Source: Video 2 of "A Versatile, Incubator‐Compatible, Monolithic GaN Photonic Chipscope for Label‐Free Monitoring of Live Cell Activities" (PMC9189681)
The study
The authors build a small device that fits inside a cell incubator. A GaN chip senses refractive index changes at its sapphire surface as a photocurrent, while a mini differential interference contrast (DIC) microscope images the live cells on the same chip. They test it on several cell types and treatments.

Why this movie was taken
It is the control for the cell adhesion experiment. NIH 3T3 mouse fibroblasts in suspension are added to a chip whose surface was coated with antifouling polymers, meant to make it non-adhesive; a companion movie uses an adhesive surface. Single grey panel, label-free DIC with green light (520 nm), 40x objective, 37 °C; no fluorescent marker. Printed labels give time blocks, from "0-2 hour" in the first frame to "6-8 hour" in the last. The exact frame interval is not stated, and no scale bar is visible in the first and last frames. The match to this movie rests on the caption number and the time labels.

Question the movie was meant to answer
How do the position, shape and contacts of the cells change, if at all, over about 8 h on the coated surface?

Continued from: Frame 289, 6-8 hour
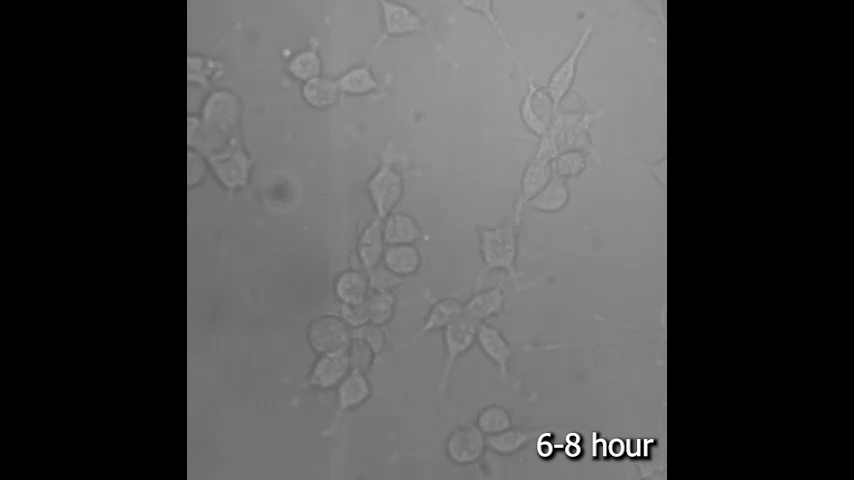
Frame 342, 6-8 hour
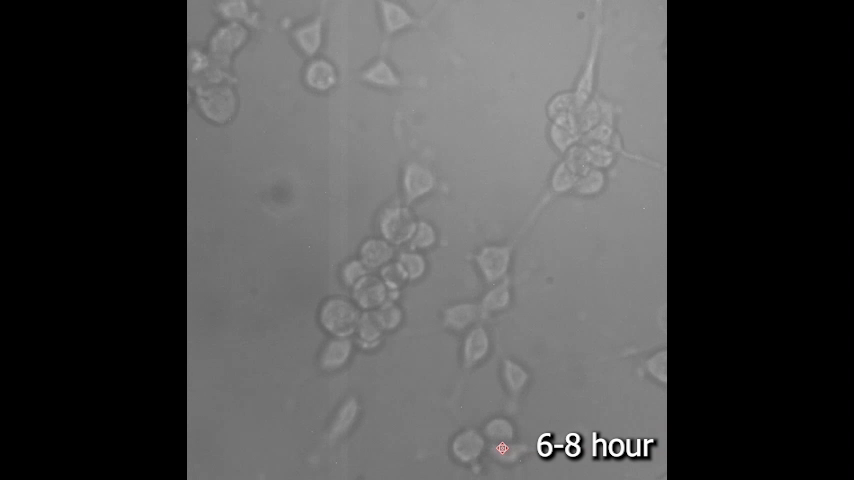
The fibroblasts are separating into leavers and stayers, as traction thins or breaks some cell–cell links while contraction compacts what remains. The tapered cell at the left-hand cluster's lower end moves out along its existing process, its body parts from the cluster and it continues as a lone spindle. The star-shaped group's lower-right cell does the same: its arm lengthens first, its body follows, its rear contact thins to a point, and its body ends up apart. This order suggests front adhesions held long enough for actomyosin to pull the rear away. One top-left cell also leaves its round partner while staying near the top-edge cell. Focus rises late on, so fine strands still joining these leavers could be hidden.

Meanwhile, the upper-right group draws into a compact, lobed mass and its link to the cornered cell stretches and thins, consistent with cohesion and cortical tension. The left-hand cluster's strand-like cell likewise rounds into the pile, although the higher focus accentuates the rounding. The upper-right link to the right-edge cell is visible again, so it may never have broken.

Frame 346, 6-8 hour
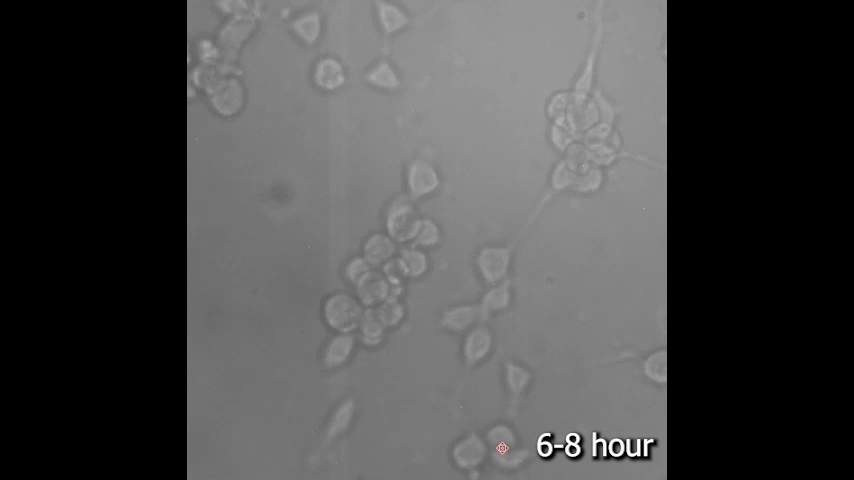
The fibroblasts are still losing body-to-body contacts one at a time, while larger groups stay cohesive and weakly anchored. At top left, the upper triangular cell and its round partner, touching at first, move apart until a gap opens between their bodies. Traction by the angular cell could have drawn out a weak contact, with the poorly anchored round cell drifting. With focus well above the surface, a thin strand across the gap would not show, so complete separation is unproven.

The left-hand cluster slides as a body by about a seventh of a cell diameter toward the upper right, its members nearly keeping their order, while the star-shaped group holds its place. Cell–cell adhesion evidently outlasts surface grip there; residual flow or pull from the few attached cells could move it. The lone spindle instead creeps farther away along its thin leading process.

At the left edge, the large lower cell becomes smaller and rounder as lobed neighbours appear beside it, consistent with contraction and perhaps blebbing. The upper-right mass and its strands barely change, so some anchors and contacts are durable.

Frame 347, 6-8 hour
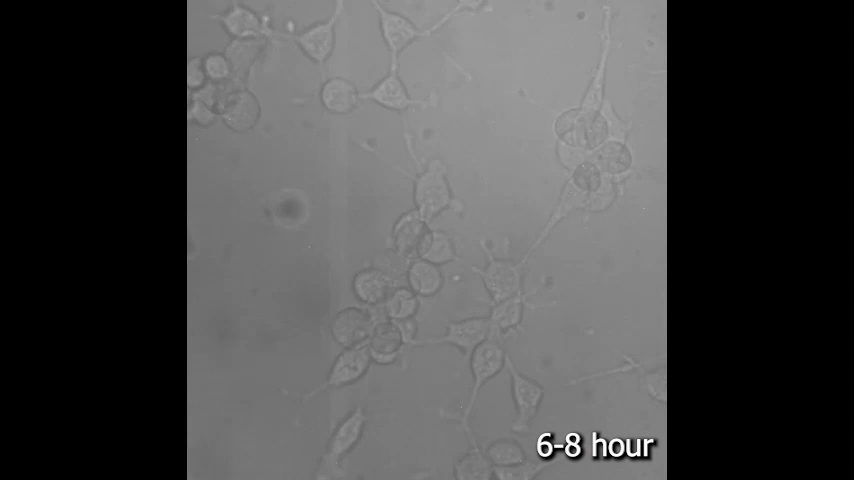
The fibroblasts prove to be held in a network of thin adhesive arms as well as in clusters. The star-shaped group's left cell reaches the left-hand cluster through a taut process, its lower cell sends a tail to the cells at the bottom edge, and its upper cell has several short, blunt arms. Concave edges between these arms suggest actomyosin tension across a few anchored tips.

Focus drops to the cell bases and the whole field shifts, so most arms were probably present earlier and little new spreading can be claimed. The cell that moved out of the star-shaped group keeps a fine strand to it. The top-left round cell is tied to both triangular neighbours, by a thin strand to one and a short process from the other. Bodies that look separate at a higher focus can thus stay tethered.

In the upper-right mass, round cells overlap paler, spread ones, as if weakly attached cells ride on anchored neighbours. The coating as seen here limits broad spreading in many cells but does not prevent local attachment.

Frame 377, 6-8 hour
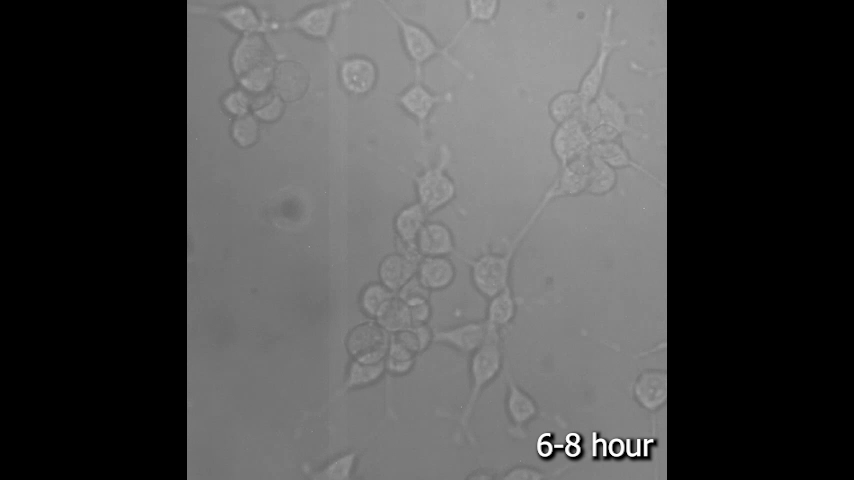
The fibroblasts are releasing some arms while others persist, so loosely held groups keep compacting or swinging. At top left, a rounded cluster slides into view mostly early on, by more than a cell diameter, while the angular cell above it barely moves. It looks like a weakly attached mass hanging from an anchored neighbour, carried by flow or cell tension.

The nearby round cell draws away early from its lower triangular partner, which then becomes diamond-shaped but keeps its upward arm. The bodies clearly part, although a fine strand between them could be out of focus.

The lower part of the left-hand cluster packs closer and shifts toward the star-shaped group as the process joining them shortens, consistent with actomyosin pulling. The long tail of the cluster's lowest cell fades while its forked tip stays put, so it is probably still held, slightly out of focus. The lone spindle at first trails a fine strand to the cluster; the strand lets go, its end remaining on the surface, and the spindle and bottom-edge cells move largely out of view. The right-edge process withdraws in steps.

The upper-right mass stays anchored, and its right-edge link is clearer, partly through focus.

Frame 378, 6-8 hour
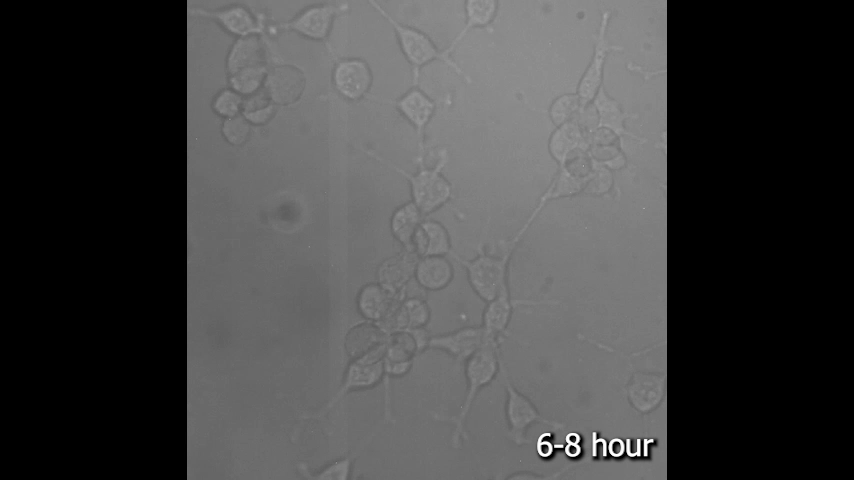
The fibroblasts keep their groupings, and most of what looks new is structure at the cell bases, brought into view by lower focus. The top cell of the left-hand cluster shows a long arm, the star-shaped group a straight sideward one, and its lower-right neighbour a forked foot; I cannot say these have just grown. The tail of the cluster's lowest cell is plain to its forked tip, and a faint strand runs between the top-left round cell and the diamond-shaped cell, so both remain anchored or linked.

Release is hard to prove in this step. The diamond cell's side arm dims between the body and the bright spot at its tip, which could be a broken arm or one slightly out of focus. The upper-right mass's right-edge link is no longer distinct although other fine arms sharpen. The star-shaped group's lower cell compacts above its held tail, consistent with actomyosin contraction. The top-left rounded cluster slides slightly farther than its angular neighbours, supporting its weak surface grip.

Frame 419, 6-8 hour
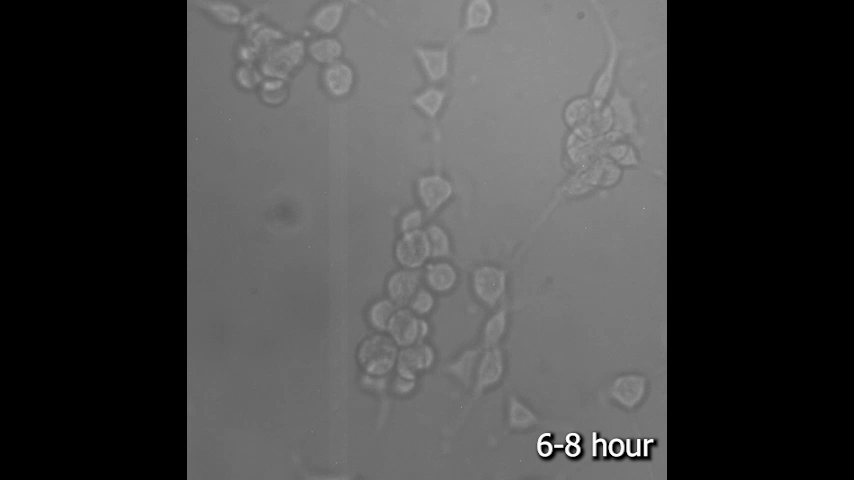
The fibroblasts continue to trade surface tension for compact cell–cell packing. The top-left aggregate first folds up toward its anchored angular neighbours, then spreads sideways as its members tumble and roughen; one cell becomes wedged between the right-hand angular cell and the lone round cell. This supports my view of a weakly held mass pulled by neighbours or carried by flow, though bleb-like contours may also mean stress.

The clearest release is in the cell above the diamond-shaped one. Its body gradually moves toward the diamond; late on its long upward arm disappears, leaving a displaced strand and a flat-topped triangle. Actomyosin recoil after an arm breaks or its tip lets go fits that sequence.

The left-hand cluster tightens into a column while overlapped cells sort into separate rounded bodies. The star-shaped group's left cell thins its link to that cluster, then retracts from it. Rising focus hides basal arms, so the upper-right strand may merely have faded, and the apparent general rounding is exaggerated.

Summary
NIH 3T3 fibroblasts spread when integrins find ligand, actin pushes the edge out and actomyosin pulls on the new adhesions; an antifouling coating should starve the first step. The cells began as smooth, mostly single spheres that slid and met. Still within 0-2 h, some flattened or sent out long, thin arms, while others stayed round in chains and clusters, and two large round cells apparently divided. During 2-4 h, some arms really let go and groups travelled one to two cell diameters to merge, but the focal plane rose meanwhile and made rounding look more general than it was. When focus returned to the surface at 4-6 h, spread bases and arms were still there; cells at cluster margins protruded, retracted or moved out, and one cell divided. By 6-8 h, round cells packed in clusters coexisted with angular cells joined by thin strands. Groups slid and compacted, but few cells held a broad, flat shape. Probably, sparse anchors gave local traction without stable spreading.

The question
Largely answered. All three properties change. Round, mostly single cells in the first frame become arm-bearing cells and clusters by the end of 0-2 h, and packed aggregates beside angular, tethered cells by 6-8 h. The surface therefore does not abolish attachment, but it limits spreading. On the adhesive companion, most cells flatten into long, broad spindles that cover the field by 4-8 h and few round cells remain; here round cells in clusters persist to the end. That contrast fits the non-adhesive label and makes a mismatch unlikely, though each surface is shown in a single field. Exact travel and timing are uncertain: the field shifts between clips, focus hides basal arms, and the frame interval is unknown.

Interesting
1. Early arms appear within 0-2 h, yet many cells look rounder at 2-4 h. Arms are visible again as soon as focus drops at 4-6 h, so much of that rounding is optical; a few arm losses, such as the lower-centre group's, are real. I am confident of attachment, less so of how often it reverses. Hold focus at the surface, map fibronectin on the coating, image paxillin by TIRF, and compare serum-free medium, integrin blockade and myosin inhibition.

2. Clusters slide and rearrange while staying joined, so cohesion may outlast surface grip. In other work, mouse fibroblasts on low-attachment plates also aggregate, with cell motility and N-cadherin implicated (PMC7787963). Persistence is clear here; cadherin involvement is a guess, since tangling, shared matrix or flow could contribute. Test calcium chelation, N-cadherin blockade or knockdown, and flow-free chambers with tracer beads.

3. Three round cells appear to divide: two near top centre in 0-2 h, whose daughters together match the mother's volume, and one in the left-hand cluster at 4-6 h, with a plate-like bar before it elongates. Fibroblasts need adhesion both to pass G1 and to finish abscission (PMC5058720), but without it they can still furrow as far as a midbody, and later traction can pull the daughters apart (PMC5823655). Cells committed before harvest could therefore cleave here, and weak footholds might or might not let them separate. Use H2B, FUCCI and midbody reporters.

